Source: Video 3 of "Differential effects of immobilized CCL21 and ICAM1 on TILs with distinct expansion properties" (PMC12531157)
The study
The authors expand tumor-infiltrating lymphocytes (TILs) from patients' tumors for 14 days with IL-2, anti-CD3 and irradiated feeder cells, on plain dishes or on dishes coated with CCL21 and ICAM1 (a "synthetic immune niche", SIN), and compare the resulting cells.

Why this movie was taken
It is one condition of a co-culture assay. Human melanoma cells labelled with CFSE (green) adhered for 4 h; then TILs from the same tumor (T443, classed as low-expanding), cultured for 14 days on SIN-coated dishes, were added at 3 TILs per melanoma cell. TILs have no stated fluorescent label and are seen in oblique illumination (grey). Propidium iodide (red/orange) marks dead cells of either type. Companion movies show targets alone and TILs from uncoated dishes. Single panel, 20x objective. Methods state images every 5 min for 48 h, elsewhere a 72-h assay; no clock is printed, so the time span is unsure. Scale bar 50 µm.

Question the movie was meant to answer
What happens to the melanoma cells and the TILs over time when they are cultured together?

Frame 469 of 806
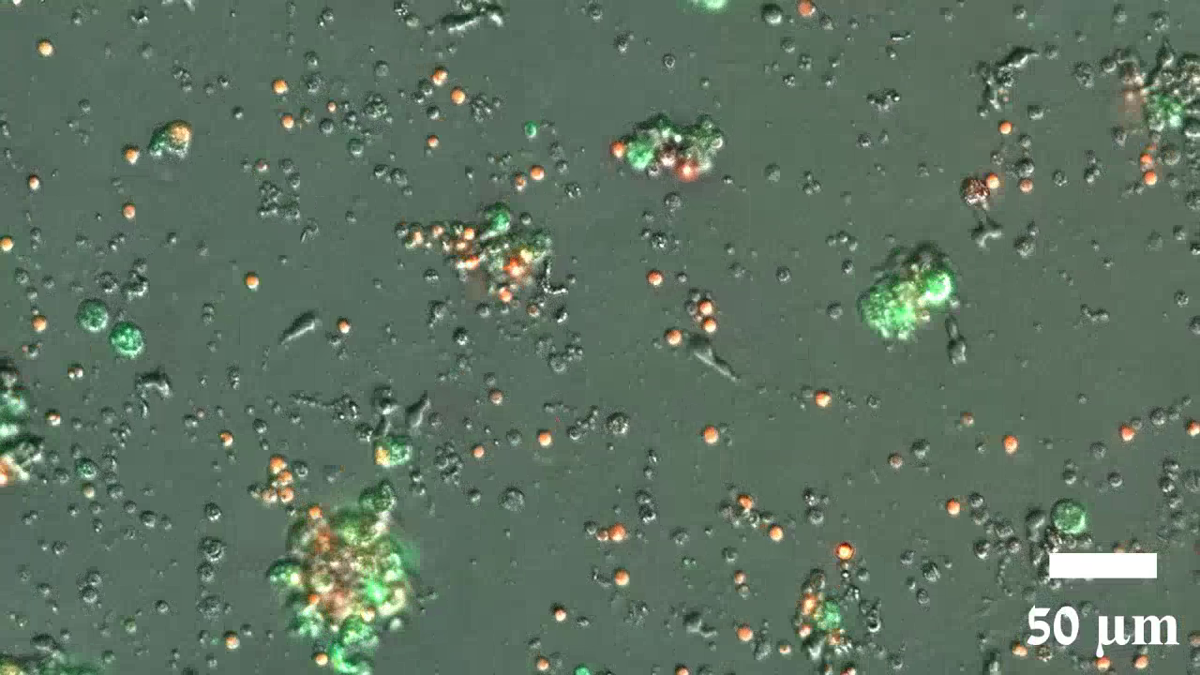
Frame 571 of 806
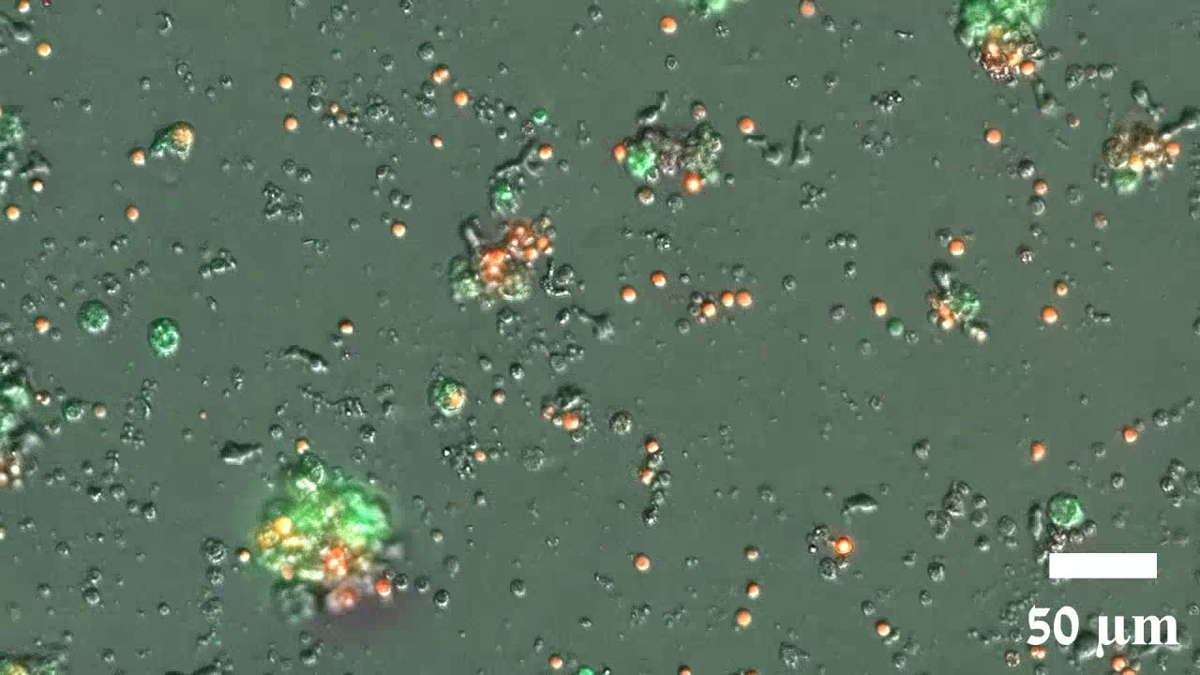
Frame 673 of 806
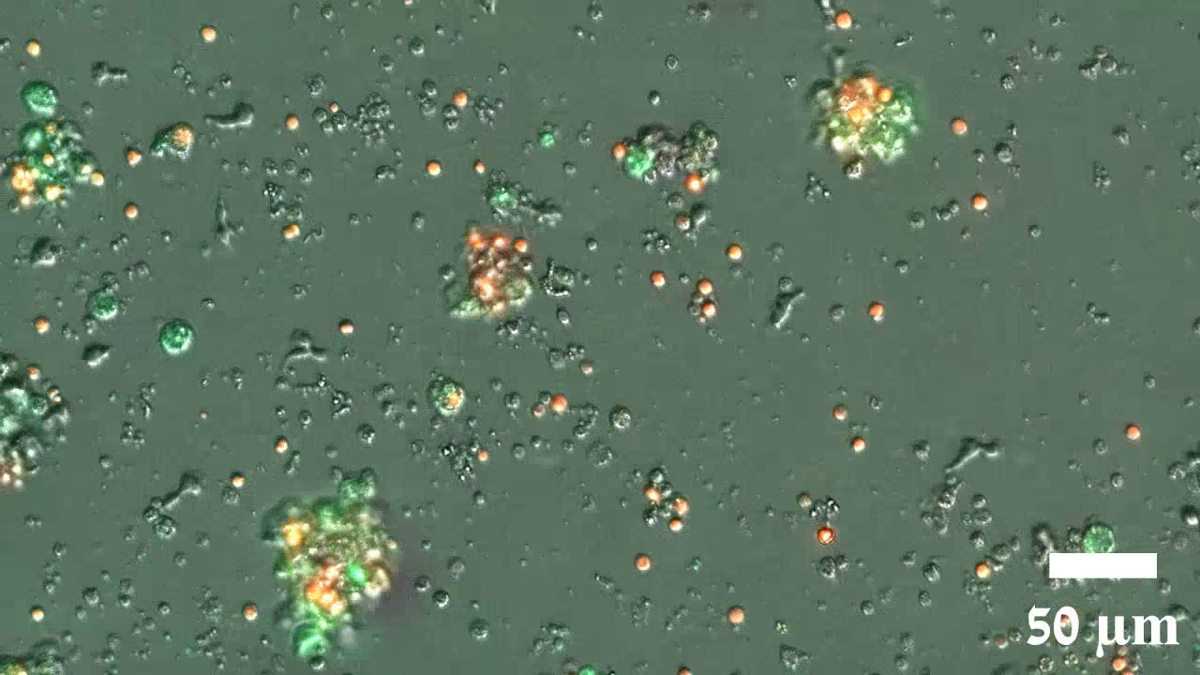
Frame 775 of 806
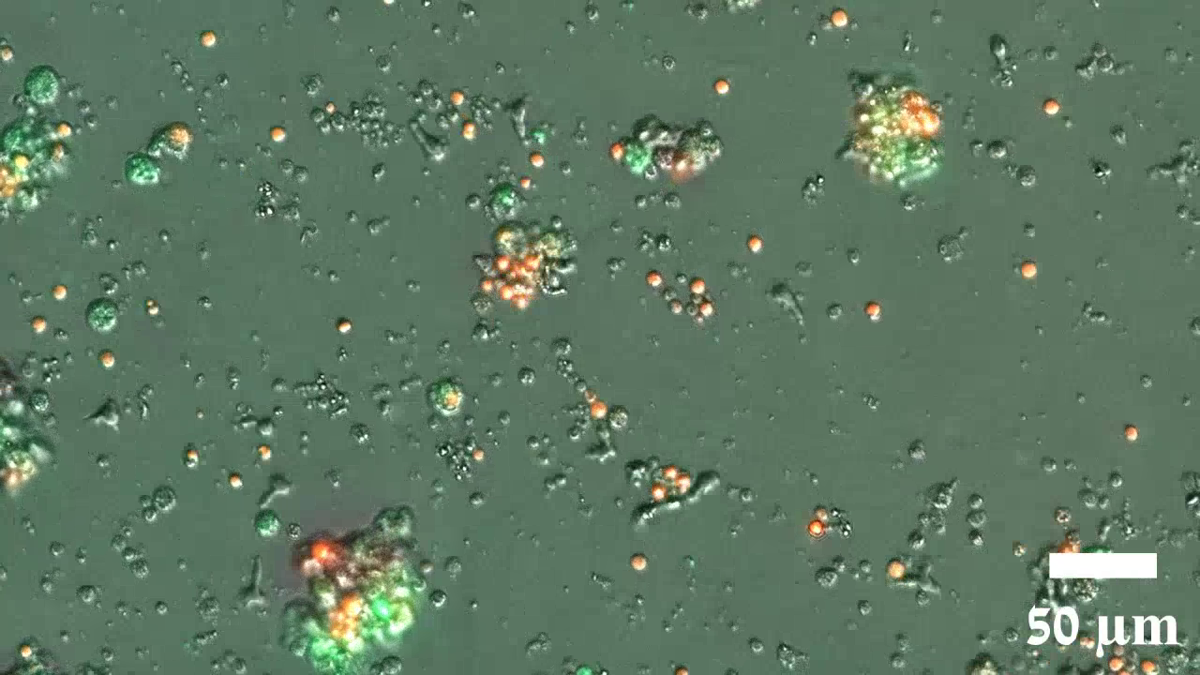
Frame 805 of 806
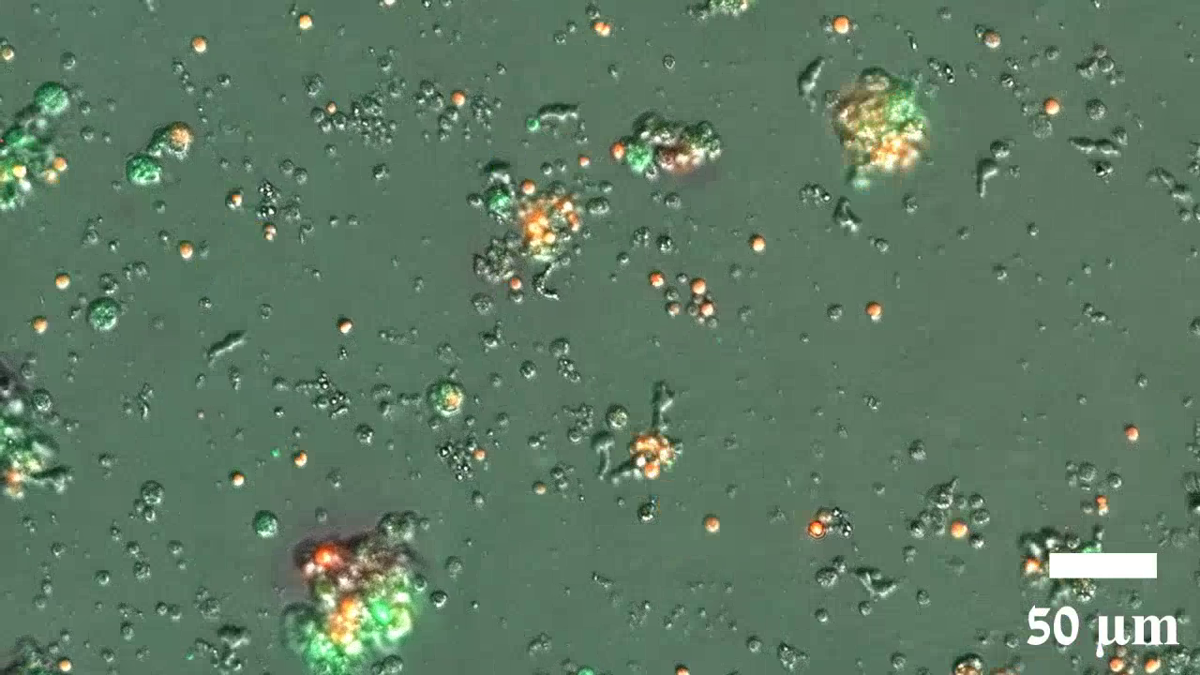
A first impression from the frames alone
The large aggregate keeps a dye-rich pole and a CFSE-bright pole for roughly a day, through reorientation. Seen: dye-rich and CFSE-bright regions lie on opposite sides in frames 483-506 and 552-644. Between frames 673 and 690 the dye-rich region changes from the lower to the upper side, with the bright region opposite, and the arrangement then barely changes to frame 805. That is about 27 h of asymmetry, longer than the late interval noted before. Random killing or random corpse uptake in a cohesive, rearranging mass might be expected to mix. Inference: living cells may adhere to each other and exclude dead ones (adhesion-based sorting), one side may have been attacked first, or corpses may have been added to one side; the string of dead cells taken in by about frame 520 favours partial corpse addition.

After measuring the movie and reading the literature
Clump's dead and bright ends only partly real
In one clump of melanoma cells cultured with T cells, a red, green-poor patch lay opposite a bright green side in 15 of 19 frames tested, but the dead-cell dye itself was on both sides, the pattern vanished from some views and came back in one jump, and nothing shows living and dead cells sorting apart.

Three things limit this report first. Depth cannot be tested in a single widefield view; the patch was not tracked through the clump's jumps; and the source's Supplementary Fig. 5 could not be opened. The measurements concern one clump, with one comparison clump.

The first reader saw a large melanoma clump keep a dye-rich pole and a CFSE-bright pole for about a day, and suggested sorting, one-sided attack, or corpse addition.

Part is there. A red, CFSE-poor patch lies opposite a bright green side, beyond shuffled blocks, in 15 of 19 frames, including 8 of 8 from 683 to 805. That measure favours separation because its two signals exclude each other, and in frames clear of the image edge only 3 of 6 pass. A red cap is already visible at 401-425.

Total dead-cell dye tells a weaker story. Its centroid differs from that of CFSE beyond the null in 3 of 19 frames and 5 of 33. From 691 to 805 the CFSE-side half holds 48-57% of the dye and 80-91% of the CFSE. What is one-sided late is CFSE, which does not mark life. Against my reading, dye leans away from CFSE in 8 of 19 frames, the direction is steady within periods, and the test misses 30% synthetic polarity, so weak dye polarity may exist.

The pattern is also interrupted: 507, 553, 673 and 681 do not pass. The apparent swap happens between consecutive kept frames 681 and 683. By eye an orange patch stays low while a red cap appears at the top. I infer a roll in depth. From 737 the clump hardly changes (match 0.87-0.93), so late persistence needs no sorting.

One string of dead cells joins at about 515-527, over 100 frames after red was first prominent. The orange cells that seem to derive from it end on the green side. This favours patchy death with attached corpses (about 0.65) over sorting (about 0.05). One-sided killing remains possible; cause is untested because TILs are unlabelled.

The second clump exceeds the null in 0 of 12 frames, although orange lies opposite green by eye at 621-737. Five other movies were viewed and none measured; Video 6 has a possible similar clump. So neither repetition nor absence is shown.

Source passages and legends do not discuss the pattern. PMC9166723, the nearest paper opened, already shows local T-cell killing in melanoma spheroids. What might be new is retention of a dead patch in a moving clump, unproven here. Interest is low.

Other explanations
Not mutually exclusive.
1) Killing first on one face, dead cells staying put: about 0.35 as a contributor. For: a red cap is seen from 401, before the string joins. Against: no attack site seen; TILs unlabelled. Untested.
2) Corpse addition as source of the main red cap: about 0.15. For: one string joins. Against: cap seen more than 100 frames earlier; the probable string cells look orange and end on the green side, followed by eye only.
3) Adhesion-based sorting of live from dead: about 0.05. For: CFSE is 80-91% one-sided in 691-805; dye leans away from CFSE in 8 of 19 frames. Against: total dye beyond the null in 3 of 19; red-only separation does not grow steadily (0.74-1.09 at 401-425, 0.20 at 673, 0.81-0.88 from 683); late clump nearly still. CFSE is not a life marker: it dilutes with division and can be lost on death (established knowledge).
4) Display or focus artefact as the whole cause: about 0.1. For: single focal plane, some saturation, unexplained green dip. Against: isolated dead-cell colour steady and the rest of the scene unchanged at 399-401.

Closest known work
Nearest opened: PMC9166723 (passages). Same: T cells kill melanoma cells locally in a clump, caspase signal next to a T cell. Differs: B16 spheroids in Matrigel droplets, dead material shed as fragments; passages read do not report lasting poles. Left as new: only the possible retention of a dead, CFSE-poor patch within a mobile clump, in one clump, unproven. 
PMC13670589 (opened, passages): same SIN, B16 and CD8 T cells; tumour clustering and shielding as a model correction; no live/dead arrangement in passages read. 
Not opened, abstract openings only: PMC7788919 (sorting in ES-cell aggregates), PMC8744335 (separating dead cells from CAR-T-treated spheroids), PMC10020329 and PMC6004589 (earlier SIN papers).

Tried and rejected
Global exposure or colour change at 399-401, where red becomes prominent in the clump: rejected, rest of scene unchanged. Repeats among kept frames: none. First red-minus-green centroid: noisy when red was scarce before 401 and mixes CFSE loss with dye; replaced by unmixing with a block null. Earlier wording that other movies showed no stable opposed poles: withdrawn, they were not measured and Video 6 has a possible case by eye. Cause of the green dip: unresolved.

